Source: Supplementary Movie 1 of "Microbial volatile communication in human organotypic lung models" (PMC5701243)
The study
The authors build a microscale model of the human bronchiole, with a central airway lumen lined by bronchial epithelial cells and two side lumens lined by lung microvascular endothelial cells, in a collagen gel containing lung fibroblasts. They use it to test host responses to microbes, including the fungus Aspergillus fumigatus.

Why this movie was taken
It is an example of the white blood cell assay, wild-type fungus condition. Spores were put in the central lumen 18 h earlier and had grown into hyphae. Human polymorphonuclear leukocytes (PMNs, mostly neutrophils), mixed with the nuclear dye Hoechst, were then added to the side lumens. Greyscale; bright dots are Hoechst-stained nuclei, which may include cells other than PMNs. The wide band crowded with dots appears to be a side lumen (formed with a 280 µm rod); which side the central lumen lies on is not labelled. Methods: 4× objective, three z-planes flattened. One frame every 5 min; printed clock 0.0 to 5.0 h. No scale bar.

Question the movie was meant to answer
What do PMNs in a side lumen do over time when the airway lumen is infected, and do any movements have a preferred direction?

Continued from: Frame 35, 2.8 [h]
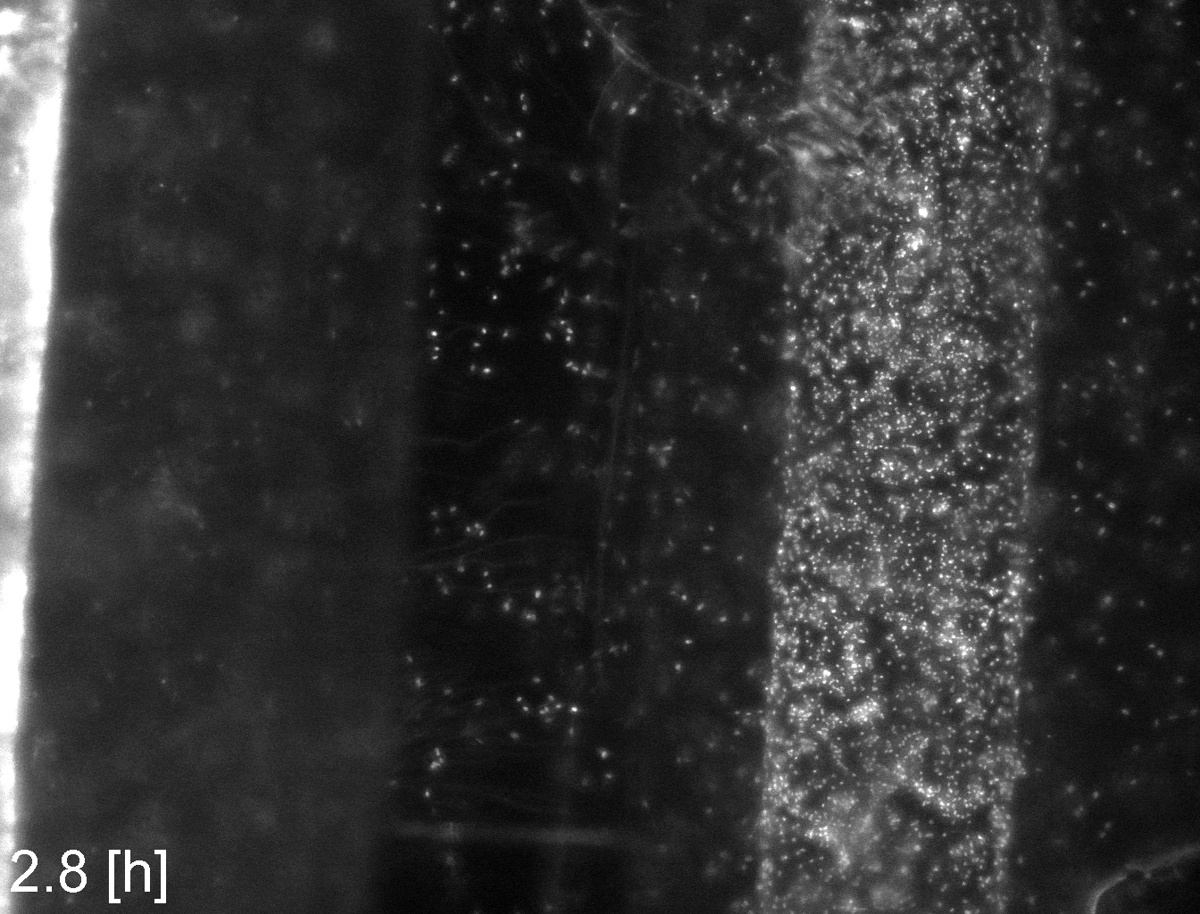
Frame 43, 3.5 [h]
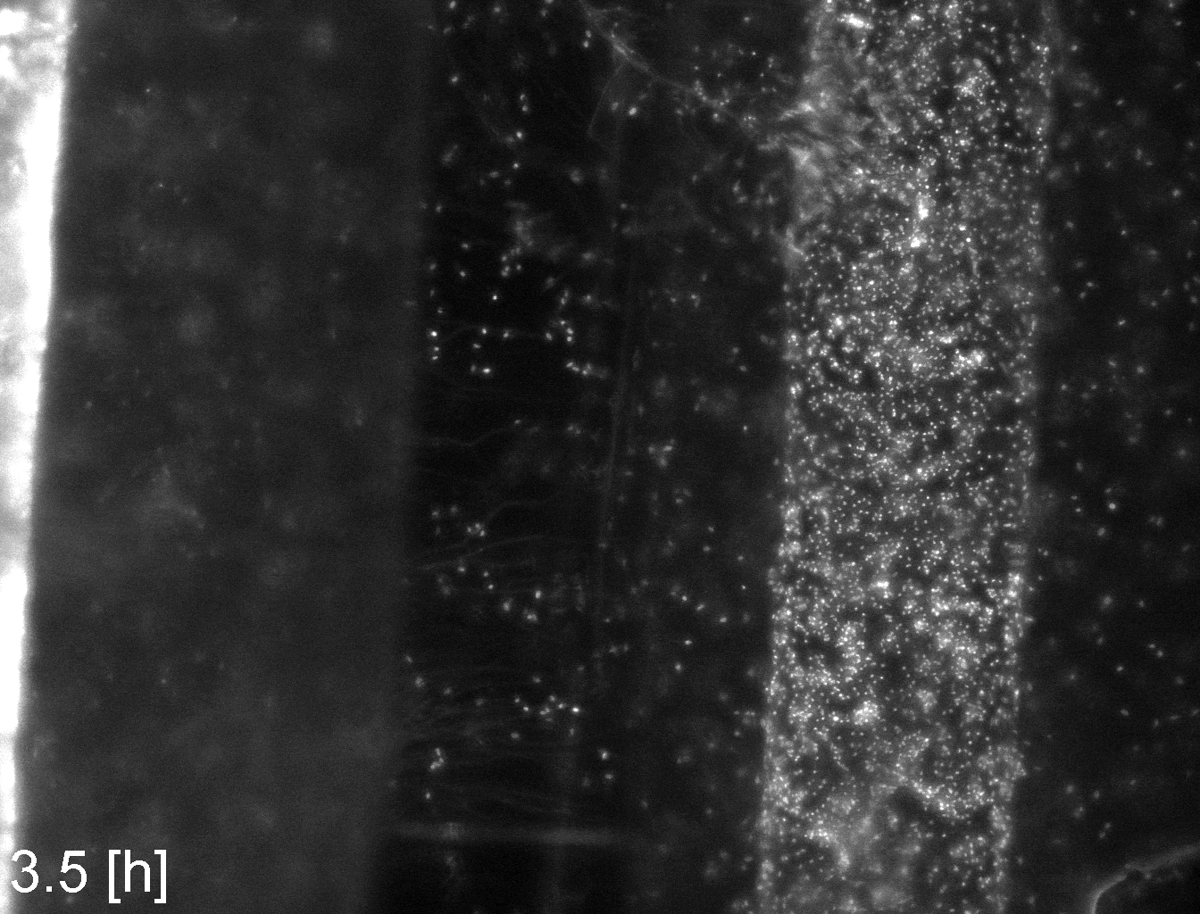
The emigrated PMNs have settled into a stand-off on the filament. About twenty lie in the gel beyond the upper wall, strung along the filament and just above it, and their number rises little. The leading cells stay about 120 µm from the wall, held in a chain of compact nuclei, while others still shuffle nearby. Neutrophils that have reached hyphae often stop to attack them, and that is probably what arrests these cells; desensitisation to swarm attractants could add to it. The opposite gel remains without comparable arrivals.

The fungus keeps growing. Hyphae in the wider gel lengthen toward the side lumen, and one sends out a side branch by about 3.4 h. Thin new strands also grow from the long filament itself, which supports reading it as a hypha. Neutrophil contact can provoke branching in other work [PMC5261818], but the branching hypha farther down has no visible PMNs on it, so ordinary growth suffices there.

Inside the lumen a loose band of PMNs forms in the upper-middle part by about 3.1 h. Its end nearer the narrower gel tightens into a small clump at about 3.2 h, still there but looser at 3.5 h. The knot nearer the upper end and the small clump in the lower half persist, perhaps anchored by dying cells or debris.

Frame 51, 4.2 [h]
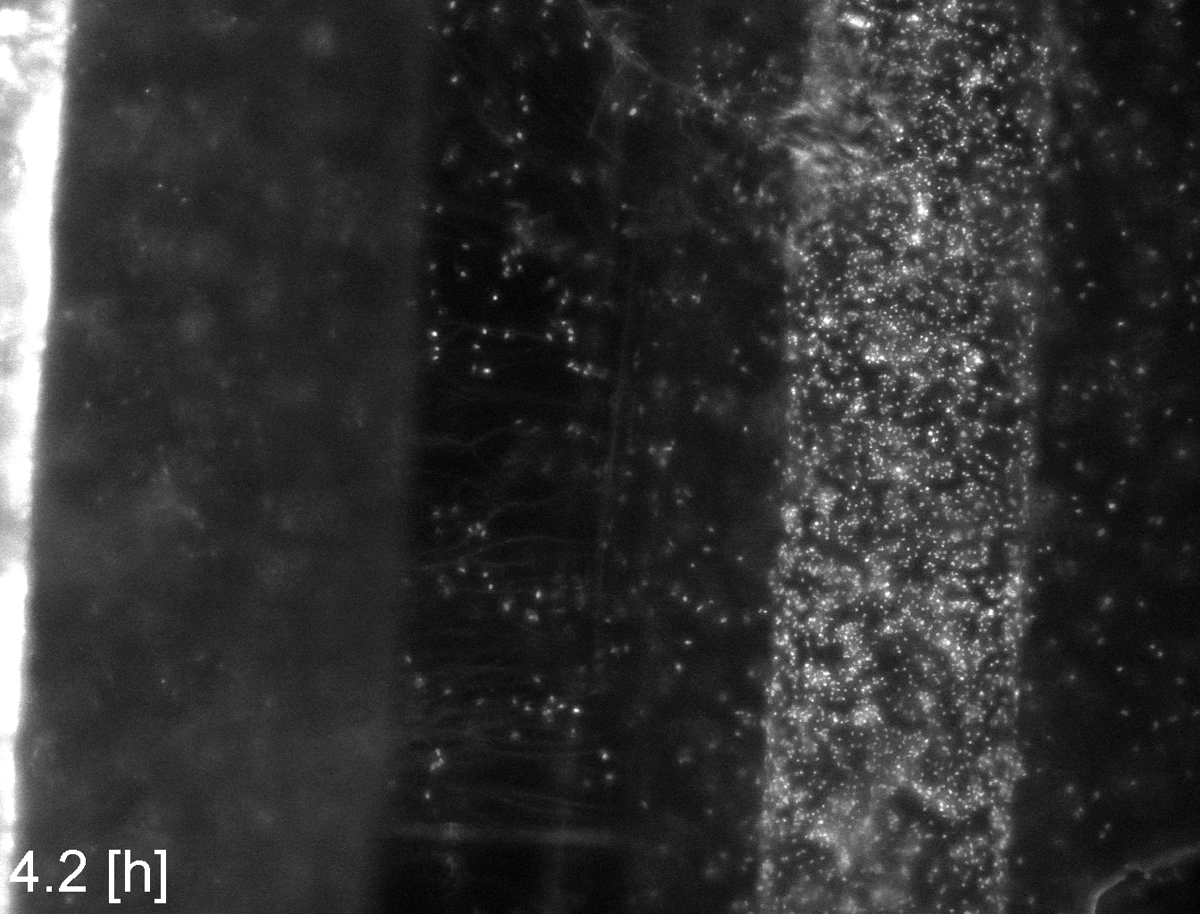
The PMNs outside the vessel hold their ground on the filament, and recruitment has levelled off. Roughly twenty still form a chain and two knots there, with no further advance toward the airway. Contact with the hypha, exhaustion of nearby recruits or loss of motility could each explain the arrest. No comparable group has formed on the opposite side, so the exit remains biased to the wall facing the probable airway and confined to where the filament meets it.

At that site, streaked material in the lumen wall sharpens and funnels toward the filament, and fewer separate nuclei are resolved beside it. It may be endothelium stretched around the breach, PMNs elongated as they squeeze through, or released DNA; the stain cannot tell these apart.

Hyphae in the wider gel are more numerous and branched, and many now reach well across the strip between its airway-facing edge and the side lumen. The PMNs have not gathered visibly on these, so distance or an intact wall may still separate the two.

Inside the lumen, cluster turnover is gentler. The upper-middle band thins by 4.2 h, a loose group below it gathers from about 3.7 h without compacting, and the lower-half clump loosens, while the tight knot near the upper end persists. Weaker leukotriene B4 relay, desensitisation or ageing of the PMNs could explain this.

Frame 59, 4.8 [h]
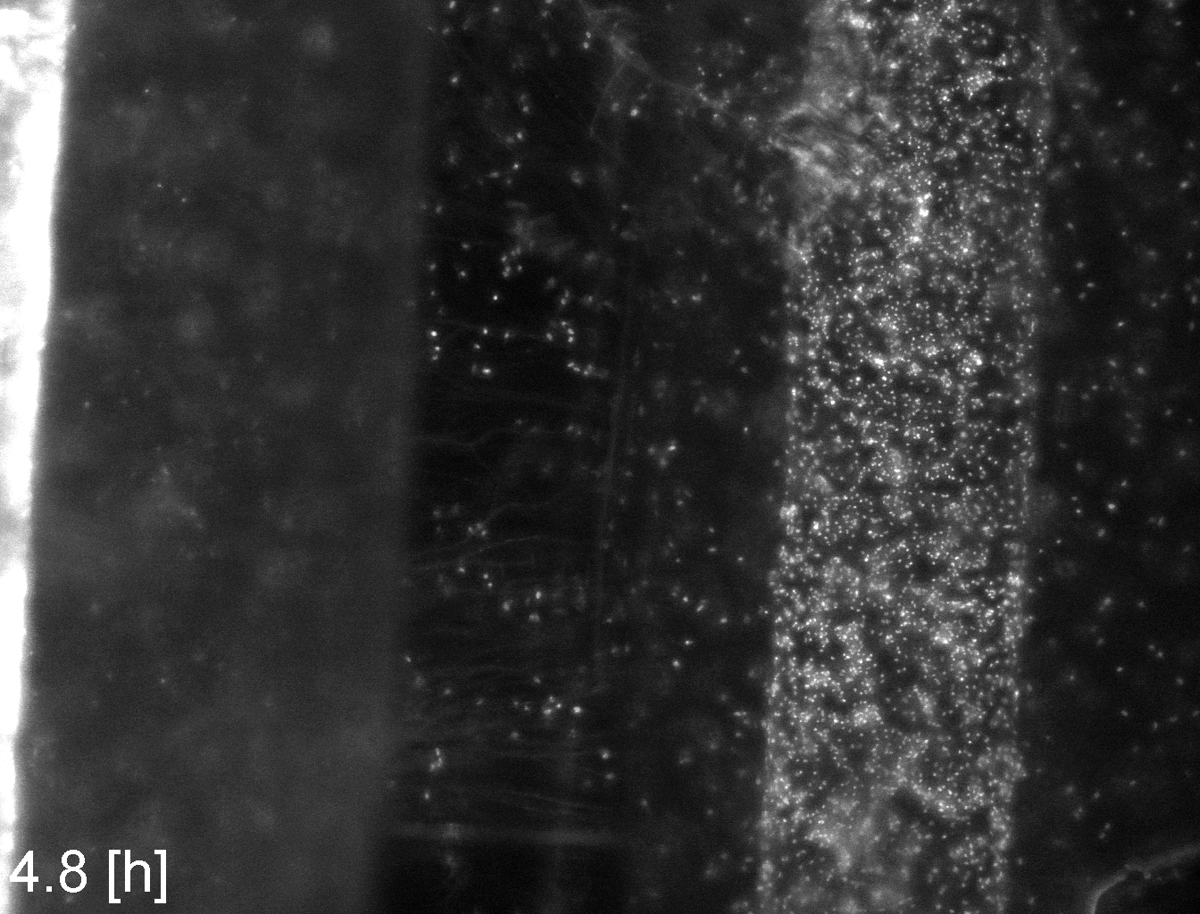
The PMNs are slowing down, both in the vessel and on the filament outside it. Inside the lumen, nuclei increasingly keep their places from one frame to the next, and only small, short-range groups form. The loose group below the upper-middle band tightens into a small clump by about 4.4 h and is slightly looser by 4.8 h, while the tight knot near the upper end persists. Settling onto the lumen floor, adhesion, and ageing or death of these short-lived cells would all fit; none is marked.

In the gel, about twenty emigrated PMNs remain along the filament beyond the upper wall, with little advance or new arrival. Some of their nuclei look dimmer, which could reflect dye loss, decondensing chromatin or drift out of focus. The opposite gel has no such group. Over nearly five hours, the migration that can be followed has therefore gone one way, from the vessel toward the probable airway, though through a single gateway and by a small minority of the cells.

Hyphae in the wider gel add only a little more length and branching. They have crossed much of the gel between its airway-facing edge and the vessel.

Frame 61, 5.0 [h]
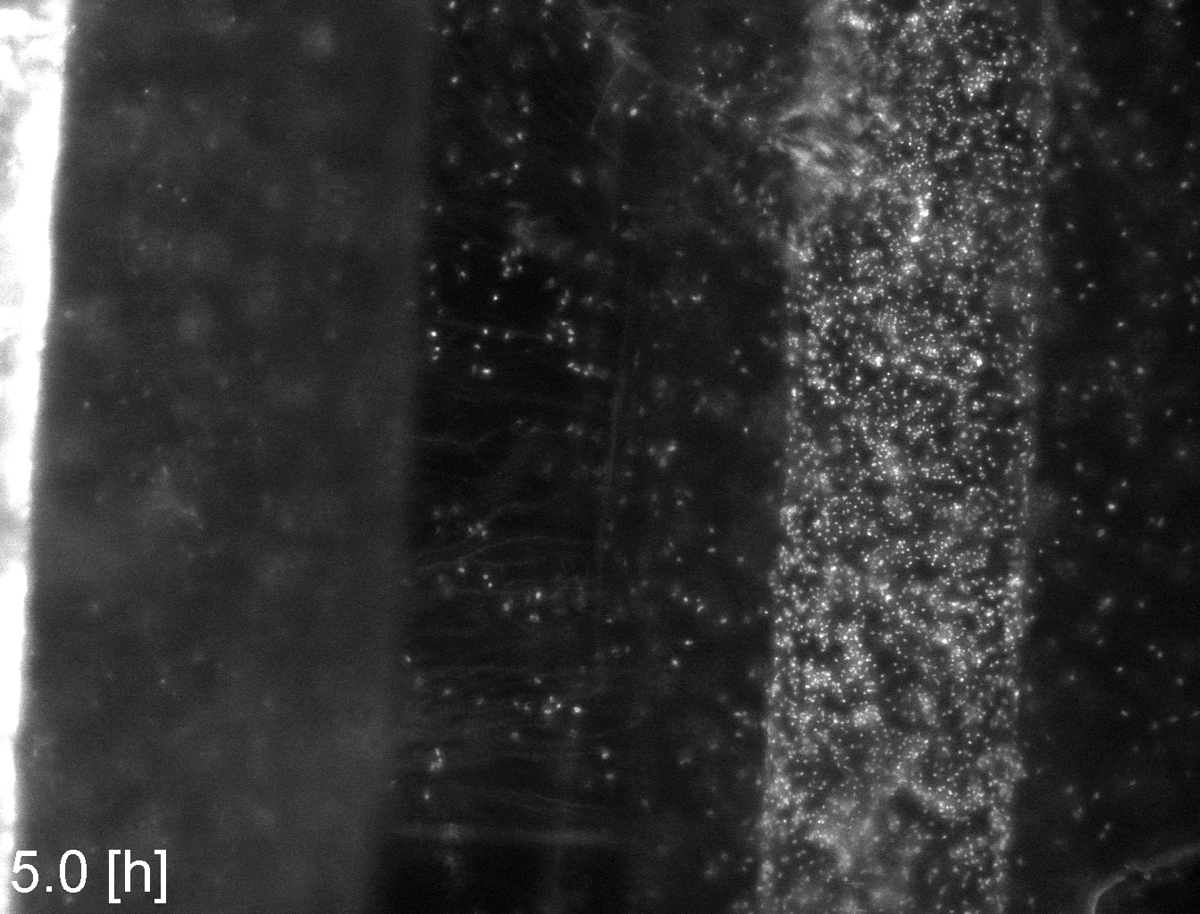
The system ends in a near standstill. Within the side lumen the PMNs only shuffle locally: the tight knot near the upper end stretches slightly along the lumen while its cells stay together, and the small clump below the upper-middle band persists loosely. The emigrated PMNs keep their positions along the filament in the wider gel, with no new departure visible in these last ten minutes. Other nuclei in both gels and along the lumen edges hold position, and the hyphae do not clearly gain.

The final pattern is asymmetric. A chain of PMNs reaches about 120 µm from the upper wall into the gel on the airway-facing side, and the opposite gel has no counterpart. This fits attraction toward the fungus, with the filament, probably a hypha already touching the vessel, acting as target, track or breach. The rest of that wall stays almost quiet even though hyphae grow toward it, so contact or a steep local gradient may matter more than the mere presence of fungus in the airway. Only comparison with uninfected and mutant conditions could show how much of this exit is due to the fungus.

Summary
In this model bronchiole, PMNs fill a side lumen whose endothelium should separate them from fibroblast-containing collagen. Across the wider gel lies a bright wall, probably the epithelium-lined airway, which about triples in brightness over five hours, perhaps as Hoechst reaches it. Hyphae grow from that side: thin filaments enter the gel and, most clearly from about 1.2 h, lengthen at their tips by roughly 1 µm per minute toward the side lumen, later branching. One long, branched filament, probably a hypha, already touches the upper side-lumen wall at 0.0 h. PMNs leave the vessel at that contact. The first specks appear outside the wall at about 0.75 h, about seven nuclei by 1.4 h, more than a dozen by 2.2 h and about twenty by 2.7 h. They advance along the filament at a net 1 µm per minute, form knots on it, and stop about 120 µm from the wall after about 3 h. Most PMNs stay in the lumen, where clumps form and re-form midway along it by about 0.6, 1.2 and 1.8 h, then shrink after about 2.6 h as the cells slow.

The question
The movie answers it largely. A minority of PMNs leave the side lumen, and they do so with a preferred direction: toward the side from which hyphae grow. Their exit is confined to the place where the branched filament meets the wall. The opposite gel, and the rest of the airway-facing wall, show no comparable influx, and older gel nuclei there stay almost fixed. This agrees with the authors' description of PMN extravasation and migration toward hyphae. Limits remain: the airway is inferred from hyphal growth and the bright wall, Hoechst is not PMN-specific, cells in the crowded lumen cannot be tracked, and no uninfected control is shown. The filament could guide cells as a track or breach as well as by releasing attractant.

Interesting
1. PMN exit happens through one gateway, where the filament touches the vessel, although other hyphae grow toward the same wall. Contact, a steep local gradient or a broken endothelium could each be required. The localisation is clear, the cause is not. Labelled *Aspergillus*, a VE-cadherin marker and a dextran leak test would separate these.

2. The emigrated PMNs advance, cluster and then stop on the filament while hyphae elsewhere keep lengthening. They may be attacking it; human neutrophils attach along hyphae and swarm on them in microfluidic channels [PMC5261818]. Confidence is high for the arrest and moderate for the target. Reporters of fungal viability and of released neutrophil DNA would show what the arrest achieves.

3. PMN clumps inside the lumen re-form at one midway site before large clusters wane. This could reflect a lasting cue followed by desensitisation, as in transient swarms elsewhere [PMC9038224], or local flow and settling. The recurrence is fairly certain, the cause is not. Blocking leukotriene B4 receptors or β2 integrins, marking dead cells and adding inert beads to reveal flow would separate these.

